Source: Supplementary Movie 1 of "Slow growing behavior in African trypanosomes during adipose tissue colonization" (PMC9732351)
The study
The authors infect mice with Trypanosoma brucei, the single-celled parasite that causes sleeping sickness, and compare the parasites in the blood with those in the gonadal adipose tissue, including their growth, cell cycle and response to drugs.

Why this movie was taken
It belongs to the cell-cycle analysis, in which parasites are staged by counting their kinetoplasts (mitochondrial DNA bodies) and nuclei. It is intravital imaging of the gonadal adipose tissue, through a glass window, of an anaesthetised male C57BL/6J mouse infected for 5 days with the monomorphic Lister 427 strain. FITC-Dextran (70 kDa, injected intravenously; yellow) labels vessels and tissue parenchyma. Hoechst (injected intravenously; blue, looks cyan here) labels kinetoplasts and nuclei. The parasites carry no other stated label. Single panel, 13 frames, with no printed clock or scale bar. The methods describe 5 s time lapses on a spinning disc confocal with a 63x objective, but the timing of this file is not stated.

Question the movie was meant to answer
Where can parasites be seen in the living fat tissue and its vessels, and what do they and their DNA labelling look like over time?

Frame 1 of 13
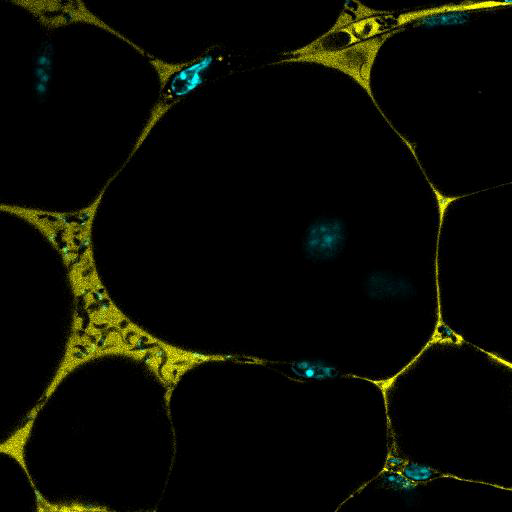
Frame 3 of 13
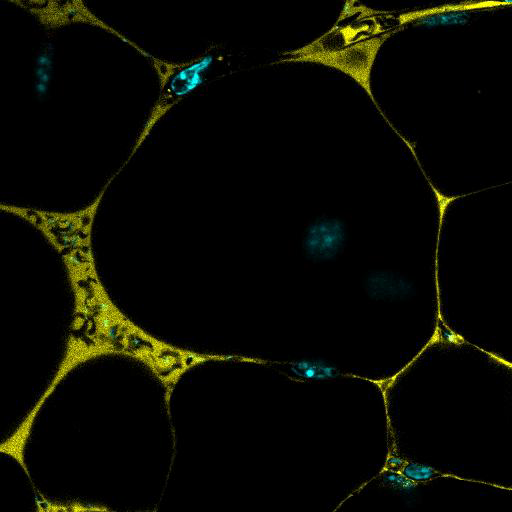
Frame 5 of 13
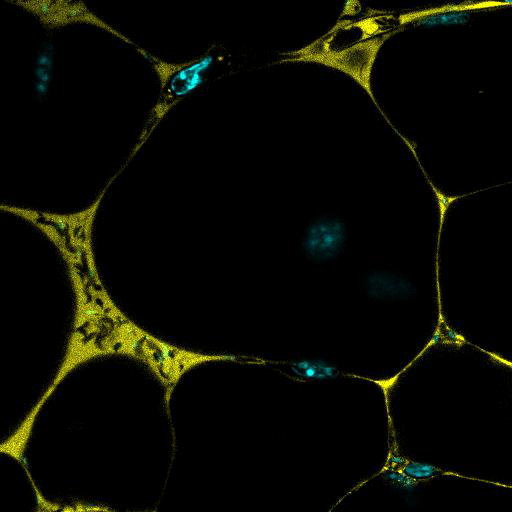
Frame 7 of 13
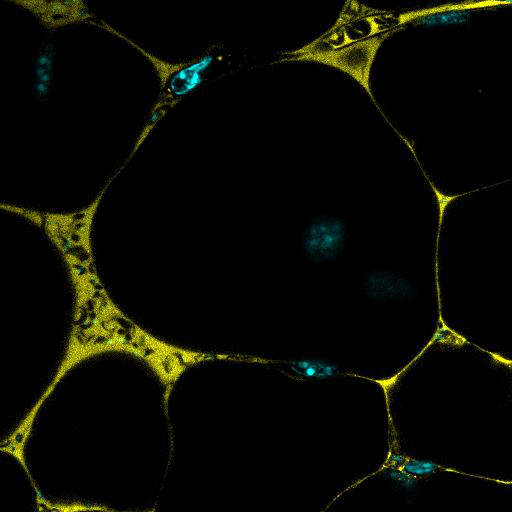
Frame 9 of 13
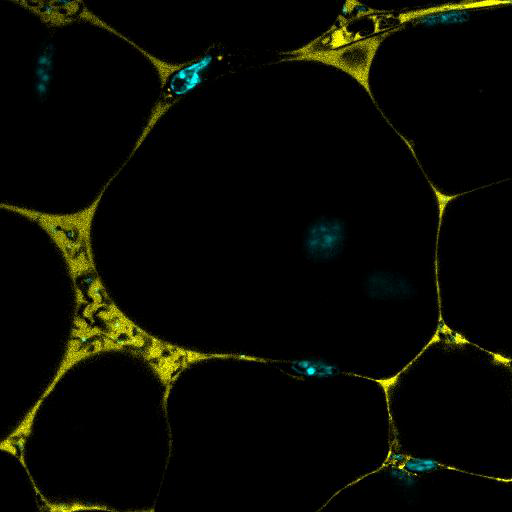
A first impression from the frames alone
Two similarly open, dextran-filled interstitial spaces differ sharply in parasite occupancy throughout. The frames show many motile shadows in the wedge at every time point. The triangle under the capillary stays almost free of curved bodies, although parasites with Hoechst spots occupy the pocket on the vessel's other side. Dextran enters both spaces, so solute access does not explain the difference. Parasites are known to be larger than dextran and can be blocked by matrix. Inference: matrix density, a poorly connected compartment, local clonal growth, or local attraction keeps the populations patchy. A single optical plane may miss parasites in the triangle.

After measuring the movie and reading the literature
One small fat-tissue gap stays nearly parasite-free
In one movie of infected mouse fat, ten gaps between fat cells all contain sleeping-sickness parasites at some point, while one small gap beside a capillary shows none clearly; that gap is probably partly filled by another fat cell, and the movie cannot show whether parasites are kept out.

What cannot be tested comes first: there is one movie, one optical plane, no matrix label, no clock and no other field. The reason for the empty gap is therefore open.

Trypanosomes in fat swim through fluid gaps between fat cells, seen here as dark bodies in glowing dextran with cyan DNA spots. The first reader noticed a crowded wedge and a nearly empty triangle beside a capillary. That contrast holds. Of 11 spaces I measured, 10 show both dark bodies and cyan spots at some time; the triangle alone shows no cyan in 13 frames. With slow drift removed, dark bodies fill 27.8% of the wedge and 0.6% of the triangle.

The two spaces are not equally open, as was claimed. The wedge is ten times larger in this plane. The triangle's middle holds a soft dark disc, without detected Hoechst, that grows and darkens through the movie, while total dextran area shrinks and a neighbouring fat cell's profile widens. I infer that another fat cell's surface lies just outside the plane and leaves only a shallow space. Some nuclei did not change in step with this drift, and only a z-stack could prove it.

Small size is not enough. Several pockets as small as the triangle's rim, or smaller, are busy, including one on the vessel's other side and a thin channel. Other small junctions do go empty, for up to 8 frames, but the triangle's rim is empty for all 13. Chance alone is therefore weak, and poor connection to the rest of the tissue stays a serious rival. Because the triangle was picked for looking empty, the count should not be read as a significance test.

A thin line in the triangle's corner bends and nearly vanishes. It may be the slender end of a parasite, which would mean the space can be entered. It is narrower than the bodies in the wedge, carries no cyan and fails the blob test, so I do not count it either way.

Matrix density, clonal growth and attraction have no measurement here. That parasites use 10 of 11 spaces, thin channels included, argues against general isolation of pockets, though not against one isolated pocket.

The paper prints this field in Fig 4a with the triangle unremarked and uses the movie for cell-cycle counts; Fig 5c and Supplementary Fig 2C give no within-field map. Uneven distribution among organs and restraint of skin trypanosomes by fat cells and collagen are published. What is left is one unused gap in one plane: real as seen, unexplained, and of low interest.

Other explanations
1) Poorly connected compartment that parasites have not reached or rarely reach: about 22%. For: only space of 11 without cyan; bounded in plane by thin septa and a vessel wall. Against: parasites occupy a comparably thin channel at (150,115) in 8 of 13 frames. Connections in z unseen.
2) Matrix that admits dextran but not parasites: about 10%. For: dextran present, no cyan in 13 frames. Against: no matrix signal recorded; the thin moving line, if a parasite, would contradict it, but its identity is unproven.
3) Clonal growth or attraction in the wedge: about 8%. Nothing recorded bears on it; wedge positions change fully between frames (lag-1 correlation 0.06), which does not reveal origin. It also does not explain why the other nine spaces are used.
4) Imaging artefact as sole cause: about 5%. Frames all differ, wedge parasites are sharp in the same plane, triangle rim is bright. Drift was removed and the contrast grew rather than shrank. A tilted plane or local depth difference is not excluded.
The thin line: parasite end, flagellum, flexing fibre or host-cell process remain open.

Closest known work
Nearest, PMC4956260 (opened, passages): trypanosomes in skin retained and constrained by adipocytes, reticular fibres and collagen bundles, by electron microscopy. Same: fat cells and matrix restrict parasite placement. Differs: skin, retention rather than an unused gap, no live gap-by-gap count.
PMC4906371 (opened, passages): heterogeneous distribution among organs; fat parasites between adipocytes or between adipocytes and capillaries. Same tissue; fixed, organ-level.
PMC8445408 and PMC10667367 (opened, passages): affinity for or entanglement with collagen, opposite in direction to exclusion by matrix.
PMC5065312 (opened, passages): variable skin density. PMC10651106 (opened, passages): intravital density differs among lymph nodes, at least 50 fields per node. PMC10769064 (opened, passages): flagellar protein affects whole-body extravascular spread.
PMC6590052, PMC8476018, PMC11634766 (opened, passages): no gap-level occupancy in passages returned. PMC5498584 (abstract only): micro-scale patchy Leishmania in skin.
Left as new: only a count of one unoccupied gap among 11 in a single live plane of fat.

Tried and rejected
My first draft called the interpretation 'not supported' and gave 70% to geometry plus chance; the drift-removed count strengthened the observation, so this was lowered to 55% and the verdict changed to 'cannot tell'. The draft also used the moving line as a sign of access; it failed the blob test, so that argument was demoted. It miscounted the (170,68) junction: its dark fraction reads 0 in 8, not 7, of frames 4-13. A threshold-based triangle mask (637 px) lost part of the disc and was replaced by a polygon. Without drift removal, disc growth inflated triangle darkness and edge drift inflated junctions (443,200) and (388,383). Adipocyte areas except the left one were unusable because segments merged. The left-limb ridge control had only 25 px, so no ridge significance is claimed. Exchange rates not attempted: timing unknown.

